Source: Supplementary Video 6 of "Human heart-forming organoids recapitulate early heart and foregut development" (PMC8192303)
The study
The authors embed aggregates of human pluripotent stem cells in Matrigel, one per droplet, and steer them towards heart tissue by switching WNT signalling on (CHIR99021) and then off (IWP2). They examine the organoids that form, and test whether such organoids can be used to study genetic defects.

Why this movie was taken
It is part of the test of losing NKX2.5, a transcription factor that controls cardiac structural genes. The organoid comes from a HES3 human embryonic stem cell line with both NKX2.5 alleles disrupted by eGFP insertion. The live, whole organoid was loaded for 1 h with the calcium-sensitive dye Rhod-4 (brighter when calcium rises), returned to plain culture medium for 1 h, and filmed on a Zeiss Observer Z1 microscope. Single greyscale panel; no structures are labelled. Scale bar 500 µm. The organoid's exact age (organoids were generally analysed on days 10-13), the frame interval and the duration are not stated. No control organoid is shown in this file.

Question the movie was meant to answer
What does the calcium signal do over time in an organoid lacking NKX2.5, and where; does the tissue move?

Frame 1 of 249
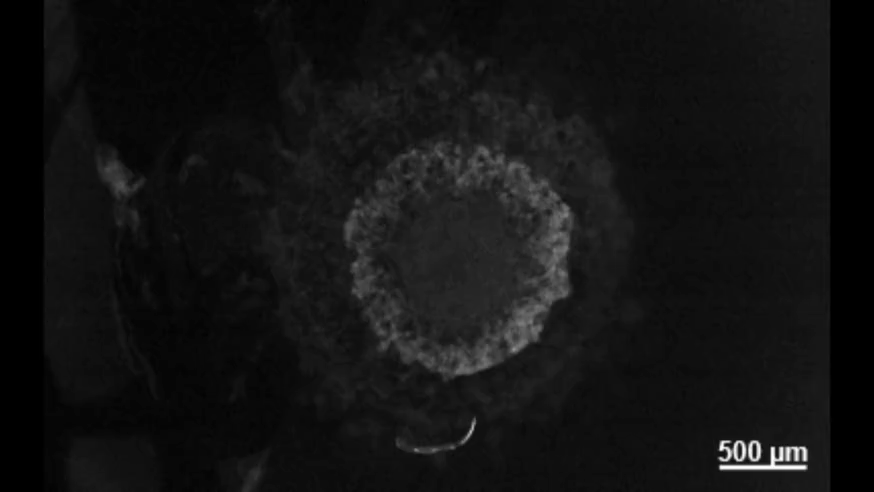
This heart-forming organoid is patterned tissue rather than a uniform ball of cardiomyocytes. In published organoids of this type, a ring of myocardium encloses an inner core of foregut endoderm and endothelial cells; outside it lies a layer of cardiomyocytes, septum transversum-like cells and more endoderm, with mesenchyme around the whole (PMC11567889). The same plan is probably visible here: a Rhod-4-bright ring about 1.3 mm across surrounds a dim core and sits within a faint, broad halo, although nothing is labelled to confirm cell identity.

In working cardiomyocytes, an action potential opens L-type calcium channels, the entering calcium releases more from the sarcoplasmic reticulum, and the rise drives the sarcomeres until SERCA and the sodium-calcium exchanger clear it. Gap junctions pass excitation from cell to cell. If conduction is fast the ring should flash almost at once; if it is slow, a wave should be seen crossing it. NKX2.5 helps control cardiac structural genes, so the test is whether cells without it still cycle calcium, stay coupled and contract.

The ring is already brighter than its surroundings, and one flank is brighter than the rest. One frame cannot say whether that flank is in the middle of a transient, more densely packed or more heavily loaded with dye. The patchy texture, with dark gaps among bright cell clusters, could reflect loosely packed myocardium or uneven dye uptake. Beating cannot yet be judged.

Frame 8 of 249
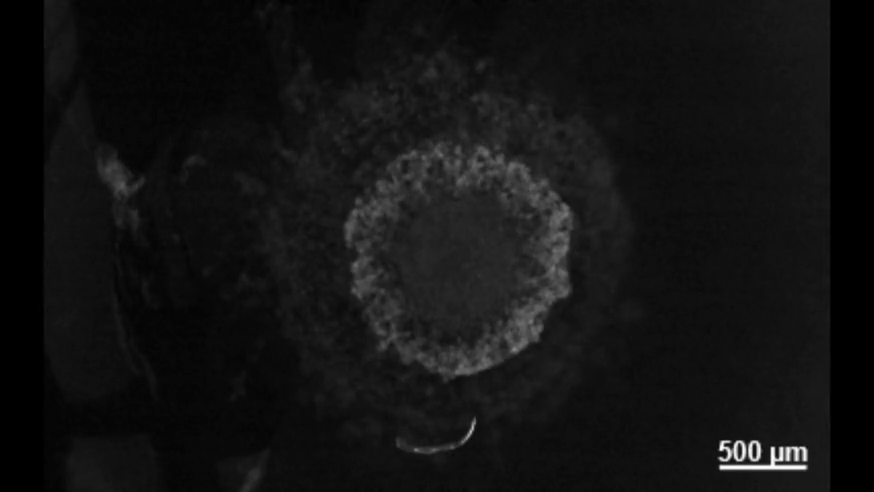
A calcium wave is travelling along the ring. The flank that started brightest is clearing calcium, as SERCA and the sodium-calcium exchanger bring its Rhod-4 signal down about halfway, while the next quarter of the ring counterclockwise (as viewed) has taken over as the place of highest calcium. The flank opposite the start, which was near its lowest level, has begun to rise ahead of the crest. So the ring as a whole hardly changes brightness, because cells entering a transient replace cells leaving one. Bleaching could dim cells but could not brighten the next ones in turn.

The extra brightness of the starting flank was therefore partly raised calcium. The orderly advance, about a quarter of the ring in seven frames, suggests excitation passing from neighbour to neighbour through gap junctions, since unconnected cells would not fire in spatial order.

The dark gaps and the border with the core shift too little to see by eye as the crest passes. Shortening is therefore small at best, and needs a whole beat before it can be judged.

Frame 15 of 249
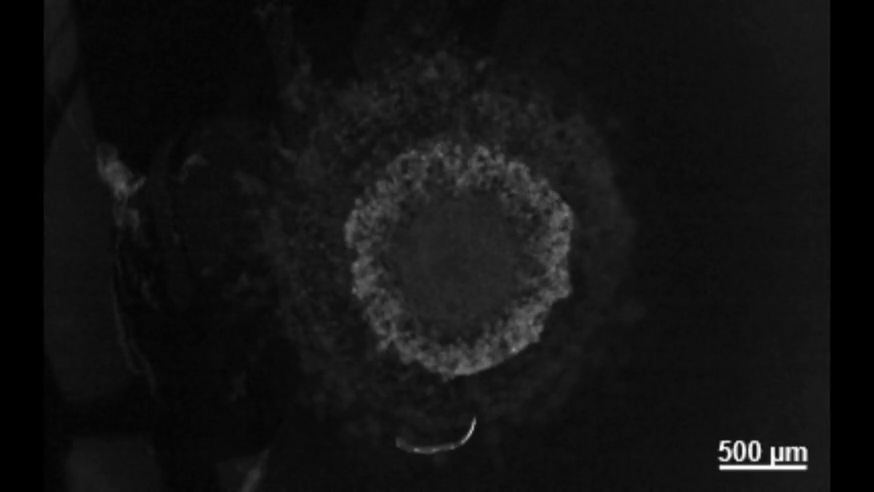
The calcium wave moves on through another quarter of the ring, and its crest now lies on the flank opposite the one that started brightest. Those starting cells have emptied their cytosol of calcium: their Rhod-4 signal is close to its lowest level, as in diastole, while cells half a ring away are near peak. Ahead of the crest, the next quarter is already rising.

At any moment about half of the ring is above the midpoint of its range, so the wave is long compared with the path it runs on. The likely reason is that each cell's transient, a rise followed by a slower fall, lasts a large share of the time the wave needs to cross the tissue. Every region seems to take its turn, with no silent gap and no patch firing out of order, which suggests that the myocardium is electrically continuous at this scale.

The starting flank keeps some extra brightness even when its calcium is low, so that part is probably dye load or cell packing. The ring's edges and gaps do not visibly shift.

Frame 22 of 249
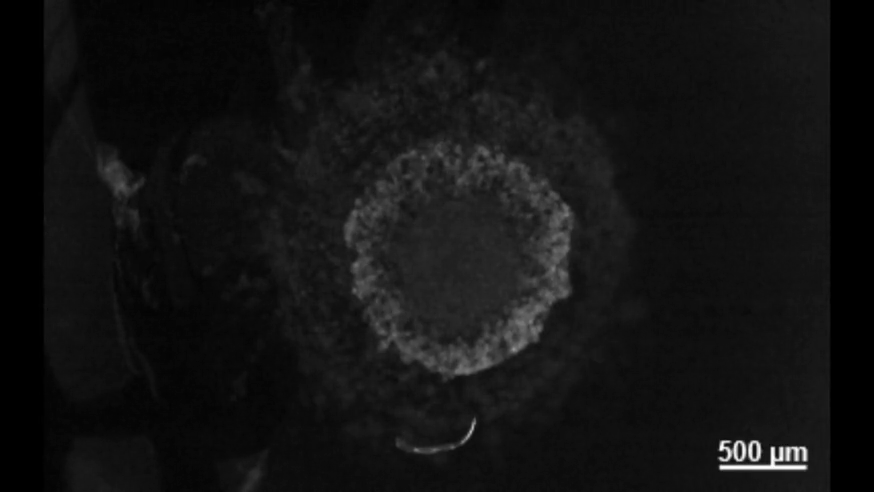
The wave has covered about three quarters of the ring, and its crest now sits in the last quarter before the flank that started brightest. Cells of that flank are already rising again from their low point, so they have recovered from their first transient and can be excited a second time. The quarter that carried the crest at frame 8 is now at its lowest.

This fits re-entry: an excitation front following the ring of myocardium around the dim core and coming back to tissue that has had time to recover. Circulation needs a path long enough, or conduction slow enough, for each cell to leave its refractory period before the front returns. Pacing from one fixed focus fits less well, because it should send two fronts around the ring in opposite directions to meet on the far side, and only one direction of travel is seen. Cells that oscillate on their own with a graded delay remain possible.

No contraction is obvious by eye in the ring's outline, gaps or core border.

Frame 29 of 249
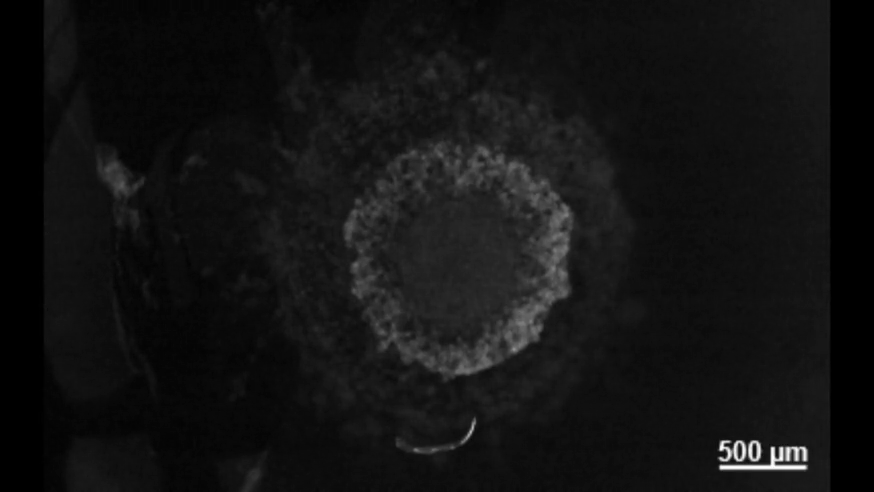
The calcium wave completes its first full lap: about 28 frames after the opening, the crest is back on the flank that started brightest and the opposite flank is low again. Rhod-4 brightness around the ring now closely repeats the first frame. In each region, calcium swings by roughly a fifth of the resting signal, climbing over about 10 frames and falling over about 18, as expected if release is quicker than removal by SERCA and the sodium-calcium exchanger.

The lap follows a path of about 3.5 mm around the middle of the ring, or about 125 µm per frame. Neighbouring regions fire in strict sequence, so cells lacking NKX2.5 still pass excitation on. The wave also reaches the halo, with a smaller swing, so excitable cells, probably cardiomyocytes, lie outside the ring too. The core shows only a faint change in step with the ring next to it, which may be light spread from the ring.

The tissue does contract, but barely: over this lap each part of the ring's outer rim draws in by about 3 µm as its calcium peaks and moves back as calcium falls. The sarcomeres are therefore activated, with a result too small to see by eye.

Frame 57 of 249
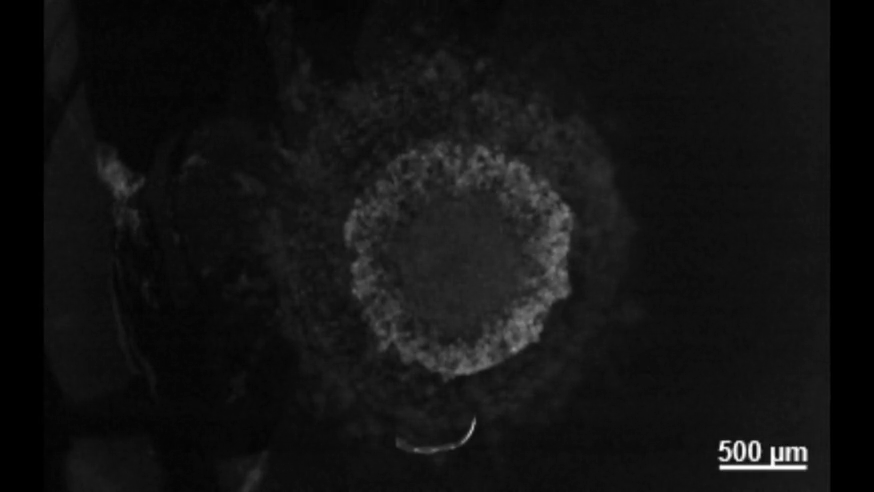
The wave runs a second lap in the same direction and at the same speed, and its crest is again on the flank that started brightest. The two frames that bound this interval look alike because they lie one lap apart, not because the cells were quiet. In between, every part of the ring rises, peaks and clears calcium once.

A repeat with almost the same timing supports a closed circuit of excitation. In such a circuit the rhythm is set by path length and conduction speed, so a regular beat needs no fast pacemaker cell. Similar single waves arise spontaneously and persist in rings of human stem-cell-derived cardiomyocytes (PMC7070090).

The rim again draws in by about 3 µm where calcium is high, as in the first lap. The ring then returns to its earlier shape, with the same clusters and gaps, so contraction is weak but fully reversed, and there is no sign of the tissue coming apart.

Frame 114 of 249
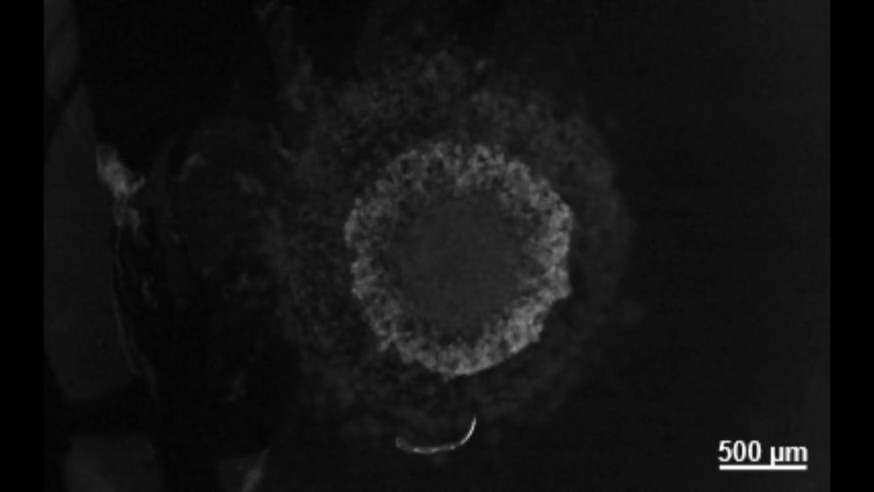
The calcium wave makes two more laps, still counterclockwise, and ends with its crest on the same flank as at frame 57. Neither lap skips a beat, reverses or breaks into separate waves. Recovery after each transient is therefore dependable: sodium and calcium channels regain excitability and the stores refill in time for the next front.

The swing in Rhod-4 is about the same from lap to lap and the mean level does not fall. Dye loss and bleaching are negligible, and the sarcoplasmic reticulum, if it supplies most of the rise, is not running down. The outer halo follows the ring, but lags it by up to about five frames on one side, so the front probably spreads outward there through more sparsely arranged or less well-coupled cells.

The rim still moves inward by about 3 µm with each local calcium peak. Calcium thus drives shortening, though only by about half a percent of the ring's radius. Few or disorganised sarcomeres, weak linkage between cells or resistance from the surrounding gel could each explain so little motion.

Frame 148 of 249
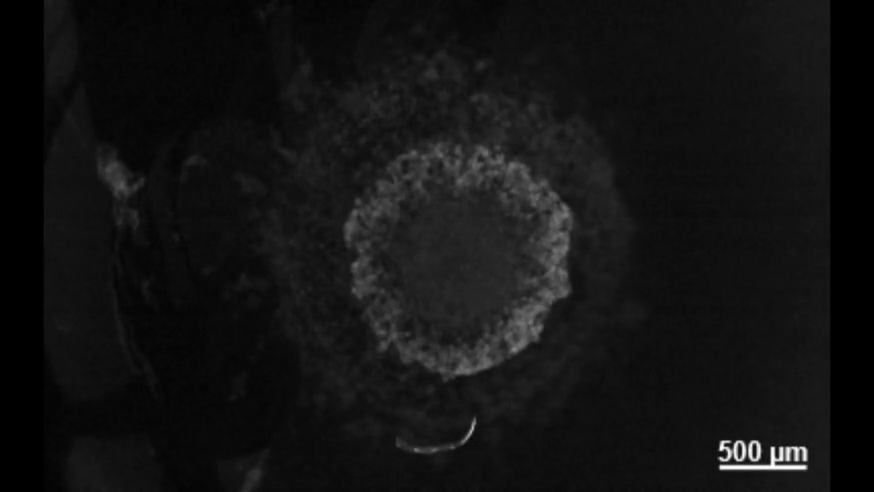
The wave continues for just over one lap, so the crest now lies a little past the flank that started brightest, toward the next quarter counterclockwise. The change in pattern since frame 114 is this difference in phase rather than a fall in resting calcium. Each region still returns to the same low level between beats, so SERCA, the sodium-calcium exchanger and the membrane pumps keep pace with repeated release without NKX2.5, and calcium does not build up.

Conduction stays orderly: the lap time is unchanged and the crest advances at an almost steady rate around the ring. The dim core probably anchors the circuit, acting as an inexcitable centre that the front must go around, much as scar or a valve ring can anchor re-entry in a heart.

Each local calcium peak is again matched by an inward shift of the rim of about 3 µm, then full recovery. The clusters, gaps and core border otherwise keep their places, and the patchy texture remains a stable feature, probably cell packing or dye uptake, that cannot be assigned to NKX2.5 loss.

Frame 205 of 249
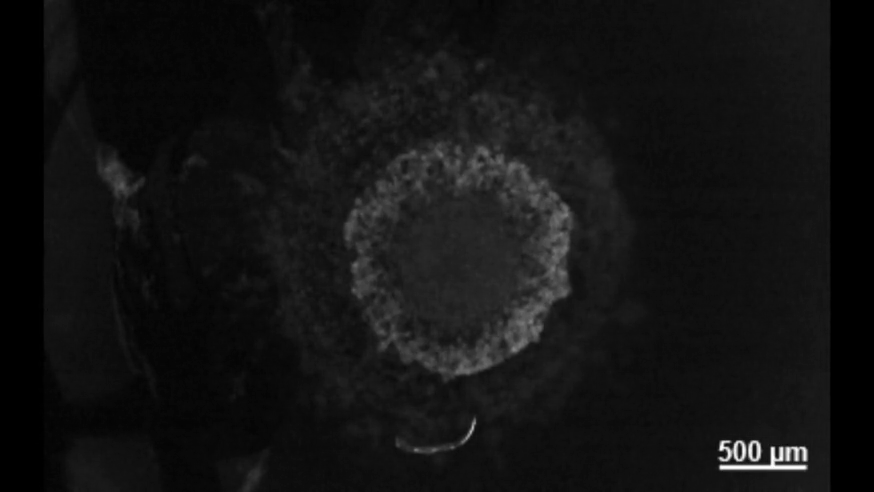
The calcium wave completes two further laps and returns to almost the same place as at frame 148. The flank that started brightest fires twice here, like every other part of the ring. Its transients look larger because it is brighter overall; relative to its own brightness its calcium swing is, if anything, smaller than elsewhere. The asymmetry is therefore more likely to come from dye load or cell packing than from stronger calcium release.

The laps match the earlier ones in duration, direction and size. The constant lap time suggests that conduction speed and recovery have settled into balance: a front that ran early would meet less recovered tissue and slow down, and one that ran late would meet better recovered tissue and speed up.

The rim draws in by about 3 µm with each passage and relaxes after it. This pairing shows that excitation still leads to contraction in cells lacking NKX2.5, but that its visible effect is very small. Immature or poorly organised sarcomeres could explain this, and nothing in the movie reports them.

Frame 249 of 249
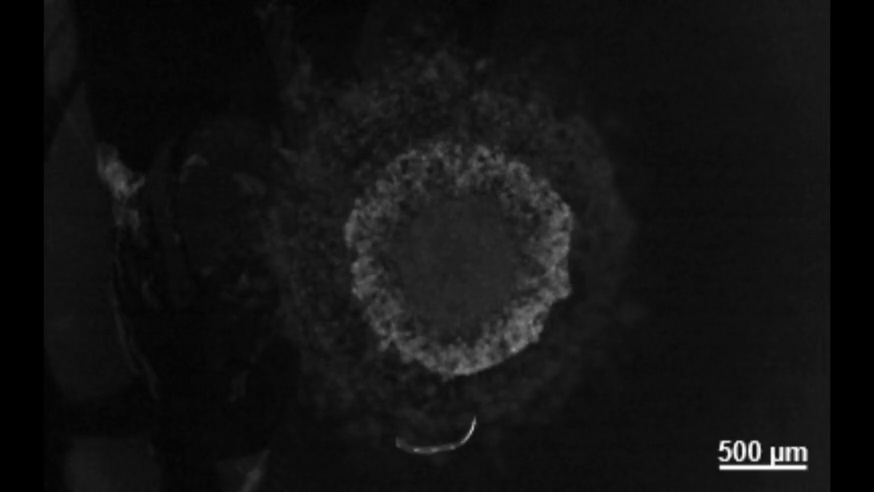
The calcium wave runs about one and a half more laps and is still going when the movie ends, with its crest on the part of the ring nearly opposite its place at frame 205. The flank that started brightest peaks once more, falls to its low point and is rising again at the last frame. The organoid is therefore never at rest as a whole: while one side is near diastole, the other is near the peak of its transient.

The wave has made about 8.7 laps in one direction, each close to 28 frames, with no block, reversal or second source. Coupling is thus good enough to carry a front around the whole ring, including through the patchy, gap-filled regions. In monolayers without NKX2.5, others found poorly synchronised calcium signals and greatly reduced connexin 43 (PMC5893543); reduced coupling could slow conduction and favour re-entry, but conduction speed cannot be compared here.

The rim keeps drawing in by about 3 µm with each calcium peak to the end. Contraction is present, local and weak, and without a matched control its weakness cannot be attributed to NKX2.5 loss.

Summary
A single calcium wave circulates continuously around the myocardial ring, always counterclockwise as viewed. It makes about 8.7 laps in the movie, one every 28.4 frames, at a nearly steady speed of about 125 µm per frame along a path of roughly 3.5 mm. Each part of the ring rises over about 10 frames, falls over about 18 and starts again, with a swing of roughly 20% of the resting Rhod-4 signal. In cardiomyocytes, excitation triggers calcium release, gap junctions pass the excitation on, and SERCA and the sodium-calcium exchanger restore rest.

The ring as a whole hardly changes brightness, by about 2%, because cells entering a transient replace cells leaving one. Frames a whole number of laps apart (1, 29, 57 and 114; 148 and 205) look alike, although every cell has fired in between. The halo takes part with a smaller swing, lagging by up to about five frames on one side. The core changes only faintly. Amplitude, lap time and baseline stay constant.

The tissue contracts very slightly: the ring's outer rim draws in by about 3 µm wherever calcium peaks, in every lap, then moves back.

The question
The calcium signal in this NKX2.5-null organoid is a rotating wave, mainly in the ring and also in the outer layer. The evidence is the ordered shift of peak timing through the full circle and the bands that repeat in the kymograph. Bleaching and lamp fluctuation are excluded, because different sides peak at different times while the empty background stays level.

The tissue does move, in step with local calcium, but by only about half a percent of the ring's radius, which is why it is hard to see by eye. Movement out of the plane could be missed. The beating rate in seconds and conduction speed remain unknown without the frame interval.

Circular beating is not in itself a sign of NKX2.5 loss. An organoid filmed for the same study as an example of circular beating also carries one wave around its ring, and another starts beats from a fixed point. The circular-beating example moves somewhat more (about 5 µm in its ring), but it is a single organoid, not matched in age or line, so no effect of genotype follows.

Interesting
1. The rhythm probably comes from re-entry around the core rather than from a pacemaker. One direction, one wave and a fixed lap time all fit, and similar waves arise spontaneously in rings of human stem-cell-derived cardiomyocytes (PMC7070090). Release of pacemaker genes is a possible contributor, since Hcn4 is described as a target repressed by Nkx2-5 (PMC4679406). I am confident of the circulation and fairly confident of re-entry; cells oscillating with graded delays could mimic it. Cutting the ring, or one well-timed electrical stimulus, should stop a re-entrant wave, whereas HCN block should mainly slow a pacemaker.

2. Coupling survives well enough for a whole ring without NKX2.5. In monolayers from NKX2.5-null human embryonic stem cells, others found poorly synchronised calcium signals and much less connexin 43 (PMC5893543). Slower conduction through weaker junctions could favour re-entry here. I am confident that conduction is continuous and unsure that it is slow. Timed voltage mapping beside parental organoids, with connexin staining, would test it.

3. Calcium rises everywhere but shortening is tiny. Reduced force and disorganised sarcomeres have been reported in NKX2.5-null cells (PMC5893543), which would fit. So would a wave that activates one side while the other relaxes and gives, or resistance from Matrigel. I am confident of the small motion and unsure of its cause. Sarcomere imaging and force measurement under paced, synchronous beats would separate these.

